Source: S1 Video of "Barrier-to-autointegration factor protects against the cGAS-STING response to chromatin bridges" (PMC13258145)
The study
The authors perturb mitosis in cultured human cells, with the MPS1 inhibitor Reversine (which inactivates the spindle-assembly checkpoint) and/or by siRNA depletion of BAF, a DNA-binding protein involved in nuclear reassembly after mitosis. They examine the resulting nuclear defects and the cGAS-STING innate immune response. Reversine is known to produce chromatin bridges, threads of chromatin connecting daughter cells, as well as micronuclei and lobulated nuclei.

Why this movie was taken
It is the control siRNA + Reversine condition, to be compared with BAF siRNA + Reversine. MDA-MB-231 breast cancer cells express H2B-mCherry (chromatin) and α-Tubulin-GFP (microtubules). The colours are not stated; magenta is presumably H2B and green tubulin, with magenta alone on the left and the merge of the same field on the right. Spinning disk confocal, maximum intensity projections, one image every 10 min for 12 h (72 frames). Scale bar 5 µm. No clock is printed.

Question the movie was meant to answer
What happens to a chromatin bridge between two cells over the hours of filming when BAF has not been depleted?

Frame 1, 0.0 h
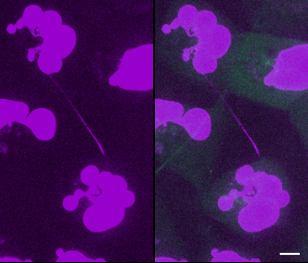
These cells have left mitosis with their genomes still physically joined. Normally the MPS1-dependent checkpoint delays anaphase until every chromosome is properly attached to the spindle. BAF then coats and cross-links the chromatin surface, helping the envelope enclose it as one nucleus. Reversine removes the checkpoint, so cells divide with misattached or unresolved chromosomes, and DNA caught between the daughters can be drawn into a bridge. BAF is left in place here, so the movie tests how long such a bridge lasts, and whether it snaps or retracts, when BAF is available.

The two probable sisters are already in interphase: their H2B-labelled chromatin is smooth and decondensed, and tubulin forms no spindle. Both nuclei are strongly lobulated, with small buds or micronuclei clustered on their concave sides, as expected after missegregation. An H2B thread about 25 µm long runs almost straight between them, suggesting tension. It is thin at the upper nucleus and thicker toward the lower one, so its chromatin is probably stretched unevenly. The thread fades just short of the lower nucleus, so that end may be detached or merely too thin to detect. The neighbours' misshapen nuclei suggest that the drug affected the whole population. Neither marker reports the envelope, BAF or cGAS.

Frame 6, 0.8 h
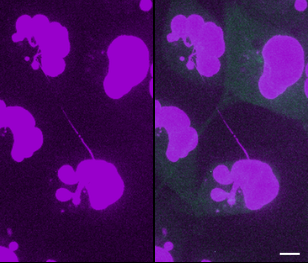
The sisters' chromatin bridge is thinning on the upper cell's side, while the rest stays straight. Its upper stretch nearly loses H2B signal by 0.3 h, can be faintly followed almost to the upper nucleus again at 0.7 h, and is dark at 0.8 h, when roughly 15 µm of beaded thread remains and a faint stub at the upper nucleus points along the same line. A severed strand would not be expected to refill, and chromatin recoiling freely should shorten or coil within one or two frames, but this thread barely contracts. A link that drops in and out of detection is therefore likelier than a break, although the membrane canal around it, unlabelled here, could also hold a broken strand extended. The nuclei move about 5 µm closer, so tension is probably easing rather than rising.

The thread now meets the lower nucleus, making the earlier gap more likely a thin link than a detached end, although overlap in projection could mimic contact. That nucleus rounds its main lobes into a smoother mass, while its side lobes persist. A tubulin focus, probably its centrosome, sits among those side lobes, so microtubules may hold that face indented. The upper nucleus stays lobed, so reshaping differs between the sisters.

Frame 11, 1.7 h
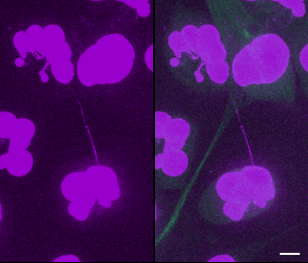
The sisters are still joined: the bridge survives as a very thin, taut chromatin strand. H2B runs unbroken to the upper nucleus at 1.0, 1.2 and 1.5 h, but its upper part dims at 1.3 and 1.7 h. A severed strand would be unlikely to rejoin repeatedly, so this stretch probably holds too little chromatin to detect whenever it leaves the imaged depth. The strand pivots as the cells move but stays straight, and the gap between nuclei remains about 22 µm, so the link is neither slackening nor retracting.

At 1.2 h it runs past a stalked bud into the upper nucleus's concave side, and at 1.3 h a short spike remains there beside the bud. The lower nucleus becomes multilobed again, so its earlier rounding was temporary; shifting cytoskeletal forces or rotation could explain this. A tubulin-rich process, probably a neighbour's, thickens and crosses near the bridge's upper end. The bridge itself shows no detectable microtubule bundle.

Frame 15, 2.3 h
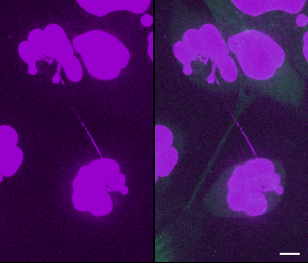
The bridge still spans the sisters, and its upper anchor is now clearer. At 1.8, 2.2 and 2.3 h a short H2B spike runs beside a stalked bud on the upper nucleus's concave side, as it did at 1.3 h, and points toward the thread. About 6 µm of path between them is nearly dark at 2.3 h, though a trace of H2B remains along it. This fits one strand drawn out of that concavity and stretched very thin, although a break in the gap can't be excluded. The thread tilts as the cells shift but stays straight and about as long overall. Its beads probably mark less-extended chromatin between stretched segments.

The lower nucleus gathers its lobes around a side cleft, and its small buds swing around its edge while the bridge stays at the nucleus's top. The compact tubulin focus seen in its concavity during the first hour is no longer distinct; tubulin instead fills the clefts between lobes, so a cytoskeletal pull on them is plausible but not shown.

The neighbour's tubulin-rich process thins and is dim next to the brighter cell region at 2.3 h, without visibly disturbing the bridge, so it probably isn't what holds the strand taut.

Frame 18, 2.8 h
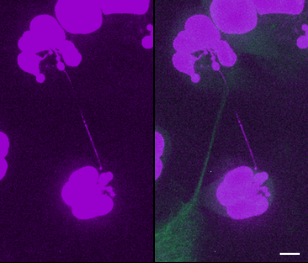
The sisters are pulling apart, and the bridge stretches without any clear sign of snapping. From the stalked bud on the upper nucleus to the lower nucleus, its path grows from about 22 to 27 µm, mostly between 2.7 and 2.8 h. Its middle loses most H2B signal at 2.5 and 2.7 h, leaving a gap near 10 µm. By 2.8 h signal reappears toward both sides of it, again suggesting a continuous but very thin strand; a break inside the gap remains possible.

At 2.7 h the upper strand lines up with the tip of the bud, and at 2.8 h it passes the bud's side. Because it ran beside the bud before, this is probably overlap rather than chromatin being drawn out of the bud itself. The lower end now meets a small knob at the edge of the lobed cleft, so this anchor lies near deformed chromatin, perhaps shaped by the bridge's pull.

The neighbour's tubulin-rich process is clearly continuous with its bright cell, which is entering beside the lower sister. Its tip now meets the upper strand in projection, so contact with it can't be excluded.

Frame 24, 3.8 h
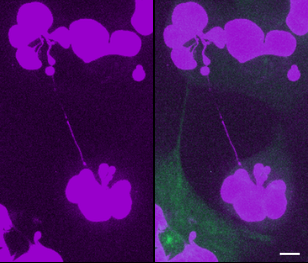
The bridge persists, but its tension seems to ease and return. By 3.5 h the path has shortened from about 27 to 24 µm and the strand bends near the lower nucleus; by 3.8 h it is straight and about 27 µm long again. Signal then resumes on both sides of a narrower gap of about 4 µm, along one line, which again favours a very thin link over a break. At 3.8 h the strand crosses a space almost free of tubulin between the two cell bodies, so it probably lies in a thin membrane canal without detectable microtubules.

The upper nucleus's left lobe sheds its terminal bud as a micronucleus by 3.0 h, though a fine tether could remain. This body moves to the tip of the stalked bud by 3.5 h, and at 3.8 h the strand seems to start beneath it, perhaps only by overlap. The lower nucleus deepens its clefts, and the anchor now meets a lobe tip.

The neighbour's process now ends about 5 µm from the strand, so the contact I suggested looks unlikely to be a lasting attachment.

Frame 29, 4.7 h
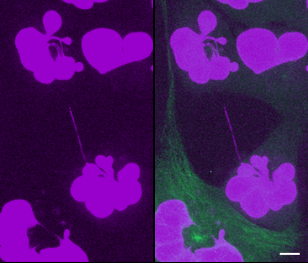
The bridge's upper attachment passes out of sight as the upper nucleus turns, so it is unclear whether this link still holds. At 4.2 h an H2B spike runs past the stalked bud, alongside its stalk and up toward the nuclear hollow, and lines up with the thread below across about 5 µm of very faint signal. The strand therefore probably emerges from the hollow, and only overlapped the bud and the micronucleus before. From 4.3 h the spike is gone, and the whole upper nucleus turns, carrying the bud toward the neighbouring nucleus and its right-hand lobe upward. The thread then points at the nucleus's near rim, its tip about 4 µm away at 4.5 h and 5–7 µm at 4.7 h. A strand running on across the nucleus to the hollow would be hidden by overlap; a nucleus released by a break could also turn this way.

The remaining 15 µm thread stays straight and meets a lobe of the lower nucleus. Its visible end varies without progressive recoil, as expected of a strand moving in and out of detection, though a membrane canal could also hold a broken end. The micronucleus now rides on the lower edge of the turning nucleus. Neither sister smooths out: the upper nucleus keeps its fine inner strands and the lower one gathers into more small lobes.

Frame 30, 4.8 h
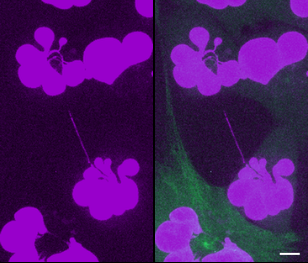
The upper nucleus keeps turning while the thread below holds its line, and the movie can't yet show whether the two are still coupled. The nucleus swings its stalked bud outward and moves about 3 µm toward the thread. The thread neither bends nor slackens, and no H2B spike reappears. Its tip is now only about 4–5 µm from the nucleus's near rim, so the roughly 17 µm to the bud is no measure of a break: a very thin strand could reach that rim or run on across the nucleus toward the hollow. The visible strand, still about 14–15 µm long, pivots slightly as its lower end follows the other sister, while its upper tip stays almost in place. A loose end would probably swing or recoil, so a residual strand, a membrane canal or adhesion likely holds it.

The upper nucleus divides its smooth left side into two lobes around a hollow crossed by chromatin strands, and a lobe meets or overlaps the neighbouring nucleus. In the lower-left neighbour, a bright tubulin focus, probably the centrosome, sits in a similar hollow. Weak tubulin spots also lie in the upper sister's own hollow. That makes microtubule forces plausible for the sisters' continued reshaping too, though nothing here tests them.

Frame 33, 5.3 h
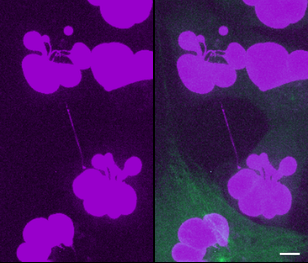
The bridge still reaches toward the upper nucleus and is not being resorbed. At 5.0 h the whole strand is dim, yet it can be traced to within about 3 µm of the nucleus's near rim. At 5.2 h only about 13 µm is visible and it curves slightly; by 5.3 h it is straight again and about 16 µm, ending about 4 µm from the rim. Such changes within 10–20 min fit a strand slipping in and out of detection better than chromatin being withdrawn. It points to this rim and not to the stalked bud, now swung to the far side, so a very thin strand could run to the rim or on across the nucleus toward the hollow. At 5.3 h the lower end meets a small knob beside a lobe that has become smoother.

The micronucleus shed around 3.0 h travels with the turning upper nucleus: it sits on the right lobe like a bud at 5.0 h and lies free beyond it by 5.2 h, still about 2.5 µm across. No new budding is needed to explain it. In the lower-left neighbour, the tubulin focus stays in the hollow with chromatin spikes facing it, strengthening the case for microtubule forces there.

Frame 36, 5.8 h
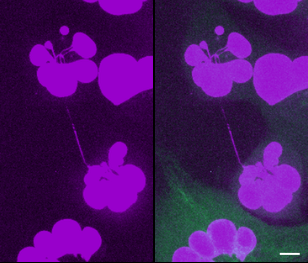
The bridge still appears to join the sisters. At 5.5 and 5.7 h its H2B signal runs about 20 µm from the lower nucleus to the near rim of the upper one, which by 5.7 h is drawn into a small point where they meet. That local deformation favours attachment over chance overlap, although the strand may also continue across the nucleus toward the hollow it pointed to at 4.2 h. The stretch that was missing from 4.3 h was therefore probably too thin to detect or outside the imaged depth, not broken. By 5.8 h the point is gone and about 2–3 µm has dimmed again, so a late break can't be excluded. The bright lower part stays straight and beaded, without recoil, which suggests unevenly stretched chromatin held under residual tension or in a membrane canal.

Both sisters keep reshaping. The upper nucleus's right lobe swings away from its main body at 5.8 h, trailing fine chromatin strands, while the lower nucleus gathers its side buds and nearly closes its cleft.

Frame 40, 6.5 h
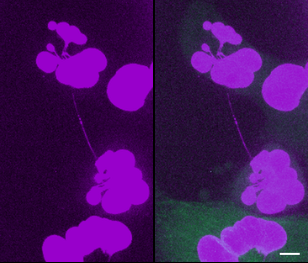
The bridge persists as a very thin link whose tension is low or eased, and neither side retracts. Its H2B signal again reaches within about 2 µm of the upper nucleus by 6.5 h, which weakens the late break I left open at 5.8 h. The rim-to-rim span varies between about 18 and 22 µm. The bright beads stay about 10 µm from the upper rim, while their distance to the lower nucleus varies from about 9 to 12.5 µm, so the variation lies mostly in the lower stretch, where a moving lobe may cover or expose the strand. The slight curve at 6.5 h argues against strong pull.

The lower nucleus turns, mostly by 6.2 h, swinging its cleft and buds to the side, while the thread's end stays on top and now meets another lobe. The true anchor may lie inside the cleft, hidden by overlap.

In the upper nucleus, the detached-looking lobe remains tethered: its fine strands draw together into a stalk as the lobe becomes more knobbly. The free micronucleus touches or overlaps this lobe at 6.5 h; fusion can't be judged without an envelope marker.

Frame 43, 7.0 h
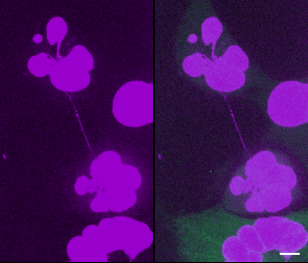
The bridge still joins the sisters, and both anchors are now clearer. Its H2B signal fades over the last 3–4 µm before the upper nucleus at 6.7 h, nearly reaches it at 6.8 h and meets its rim at 7.0 h, as a break would be unlikely to do. At 6.8 h the lower end runs as a small knob into the cleft between two lobes, which supports an anchor hidden there; by 7.0 h this end is dim, perhaps covered by the shifting lobe. The span is about 20–22 µm at 6.7–6.8 h and 18–19 µm at 7.0 h, and the thread straightens. Its beads lie 9–10 µm from the upper rim until 6.8 h and about 6 µm at 7.0 h, when that rim bulges toward them, so the shortening then lies on the upper side.

The upper nucleus's tethered lobe rounds into a teardrop, still on its stalk. The micronucleus touching it separates by 6.8 h and drifts about 2 µm away, so that contact probably wasn't fusion. The small stalked bud folds onto, or overlaps, the left lobe. The nuclei therefore keep changing shape while the bridge hardly does.

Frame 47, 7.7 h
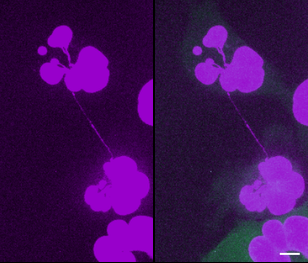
The bridge stays intact, and its bright beads return to their usual place along it. They lie about 10–11 µm from the upper nucleus from 7.2 h onward, as they did up to 6.8 h, so the 6 µm at 7.0 h was a brief approach of the upper rim and not the start of lasting stretch. The whole span stays about 19–22 µm. The upper stretch is dimmer than the rest but traceable, ending in a small H2B knob at the upper rim from 7.3 h; it probably holds less chromatin per length. The thread kinks near the lower nucleus at 7.3 h and is straight again by 7.7 h, so tension probably fluctuates as the cells move.

The upper nucleus narrows the neck to its left lobe, where the small bud re-emerges beside an arched strand; it had folded, not fused. The stalk of the tethered lobe resolves into several fine strands, and the micronucleus is free of both lobes from 7.3 h. In the lower sister a tubulin focus, probably its centrosome, stands out among the nuclear lobes at 7.5–7.7 h, so microtubules could be pulling on them.

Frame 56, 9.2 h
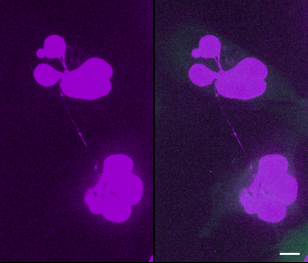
The bridge's lower stretch may now be failing. This part kept its H2B signal while the upper stretch came and went, but at 9.2 h about 4 µm of it goes dark. An H2B fragment remains beyond the gap, beside the lower nucleus's cleft and exactly in line with the thread. A fresh break would probably recoil or bend, and earlier gaps refilled, so extreme thinning is as likely as rupture.

Stretching probably contributes. From 8.2 to 8.3 h the lower nucleus rearranges its lobes and exposes the thread's end, which then runs along the top lobe toward the cleft, supporting the hidden anchor proposed earlier. The path lengthens from about 19 to at least 21 µm, and the beads end about 12 µm from the upper nucleus.

In the upper nucleus, the small bud merges with or folds back onto the left lobe, which becomes a smooth teardrop. The micronucleus alternates contact between this lobe and the tethered one, so these contacts are probably not fusion.

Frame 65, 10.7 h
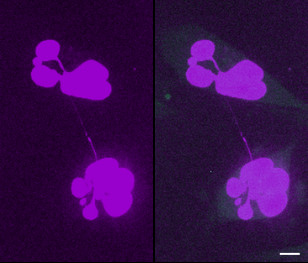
The bridge still joins the sisters, so the rupture I considered at 9.2 h now looks wrong. By 9.3 h H2B again fills the dark lower gap and the thread meets the lower nucleus, as a strand too thin to detect could do but severed ends would be unlikely to. Its visible span falls from about 22 to 17 µm and then varies between 16 and 19 µm while staying nearly straight. The beads keep about 10–11 µm from the upper rim from 9.3 h on, so most of this variation lies in the lower stretch, probably because lobes cover and expose an end anchored in the cleft; at 9.7 h that end runs beside the top lobe as a small knob. Bulk retraction of chromatin is therefore not evident.

The lower nucleus reopens its cleft by 9.7 h and extrudes two side lobes, one a stalked teardrop by 10.7 h with a small micronucleus-like body beside it. In the upper sister, the micronucleus now touches or overlaps both side lobes. Nuclear reshaping thus continues without breaking the bridge.

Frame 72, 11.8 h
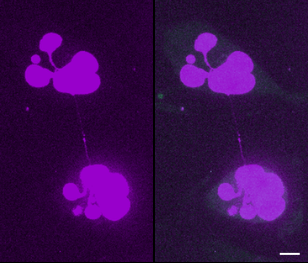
The bridge outlasts the movie: the sisters stay joined by a taut, very thin chromatin strand through this last frame, about 12 h on, with no convincing snap or retraction. It has nevertheless become fainter: H2B along its lower stretch is now about half as strong as at the start, while the glow around the lower nucleus has not dimmed, so bleaching is an unlikely explanation. The strand has probably lost chromatin or histones; in other cells, stretching ejects histones from bridges [PMC7347108].

The upper rim is drawn into a small point where the strand meets it at 11.3, 11.5 and 11.8 h, which supports real attachment under mild pull. The span changes only from about 16 to 18 µm as the strand swings more upright, and the beads stay about 11 µm from that rim, so the change again lies in the lower stretch.

The lower cell withdraws its pointed edges by 11.8 h and becomes rounder, yet the strand holds. Its chromatin remains decondensed, so this isn't mitotic entry. Its side lobe gains a clearer stalk, while a small bud that looked tethered at 11.3–11.7 h appears separate by 11.8 h. In the upper sister, the micronucleus clears both lobes by 11.3 h, so its earlier contacts weren't fusion.

Thus, with BAF present, this bridge persisted; its envelope integrity and BAF's contribution need other markers and the depleted comparison.

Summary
BAF normally cross-links the chromatin surface so that one envelope encloses each genome. Reversine removes the checkpoint delay, so chromosomes can missegregate or remain joined as daughters separate. Here, two probable sisters begin in interphase with lobulated nuclei and a straight chromatin bridge about 25 µm long.

The bridge stretches to about 27 µm by 2.8 h, bends at 3.5 h and tightens again by 3.8 h, so tension probably fluctuates as the cells move. Its upper stretch repeatedly drops out and returns. From 4.3 h the upper nucleus turns and hides the attachment, but H2B reaches that nucleus's near rim at 5.5–5.7 h and again at 7.0 h, and a lower gap at 9.2 h refills by 9.3 h. These returns favour a very thin strand over rupture. At 11.8 h about 18 µm still spans the sisters, and the upper rim is drawn to a point. H2B along the bridge has by then fallen by about half.

Meanwhile both nuclei keep forming lobes and stalks without smoothing out or entering mitosis. One micronucleus, shed by the upper nucleus at about 3 h, stays beside it to the end.

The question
With BAF not depleted, this bridge most likely persisted for the whole 12 h, thin and mostly straight, without clear snapping, recoil or resorption. The frames at 0.0, 5.7, 7.0 and 11.8 h support this best. In the study's BAF-depleted companion movie a break leaves a crooked free end on one nucleus as its sister departs; nothing like that happens here. The answer is still partial: for most of 4.3–5.3 h the link to the upper nucleus is not visible, so a break held in place by a membrane canal can't be excluded. Persistence may also owe much to shortness: in other cells, keeping bridges below about 50 µm almost abolished breakage [PMC7347108]. One bridge gives no frequency, and BAF's role needs many bridges of matched length. Envelope integrity and cGAS are not reported.

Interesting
1. The bridge loses about half its H2B while getting shorter, and the nuclear glow does not dim. Its beads usually stay about 10–11 µm from the upper rim from 6 h on. Stretching ejects histones from bridges elsewhere [PMC7347108]; here that, or chromatin sliding into a nucleus, is a guess. Imaging a DNA dye or GFP-BAF with H2B, and bleached marks on the strand, would separate these.

2. The upper strand runs beside a stalked bud toward the nuclear hollow until 4.2 h, then seems to meet another rim from 5.5 h. Probably the nucleus turned and the strand now crosses it to the same hidden anchor; a break followed by chance overlap is less likely. Fast 3D imaging with membrane and lamin markers, plus laser cutting, would test this.

3. A tubulin focus, probably the centrosome, sits among the lower sister's lobes in the first hour and at 7.5–7.7 h, with weaker spots in the upper sister's hollow and a bright focus in a neighbour's. Microtubules may shape the lobes. In HeLa cells lacking YB-1, low nocodazole reduced lobulation [PMC4350100], though other mechanisms may apply here. Centrosome labelling with nocodazole or dynein inhibition after mitosis would test it.

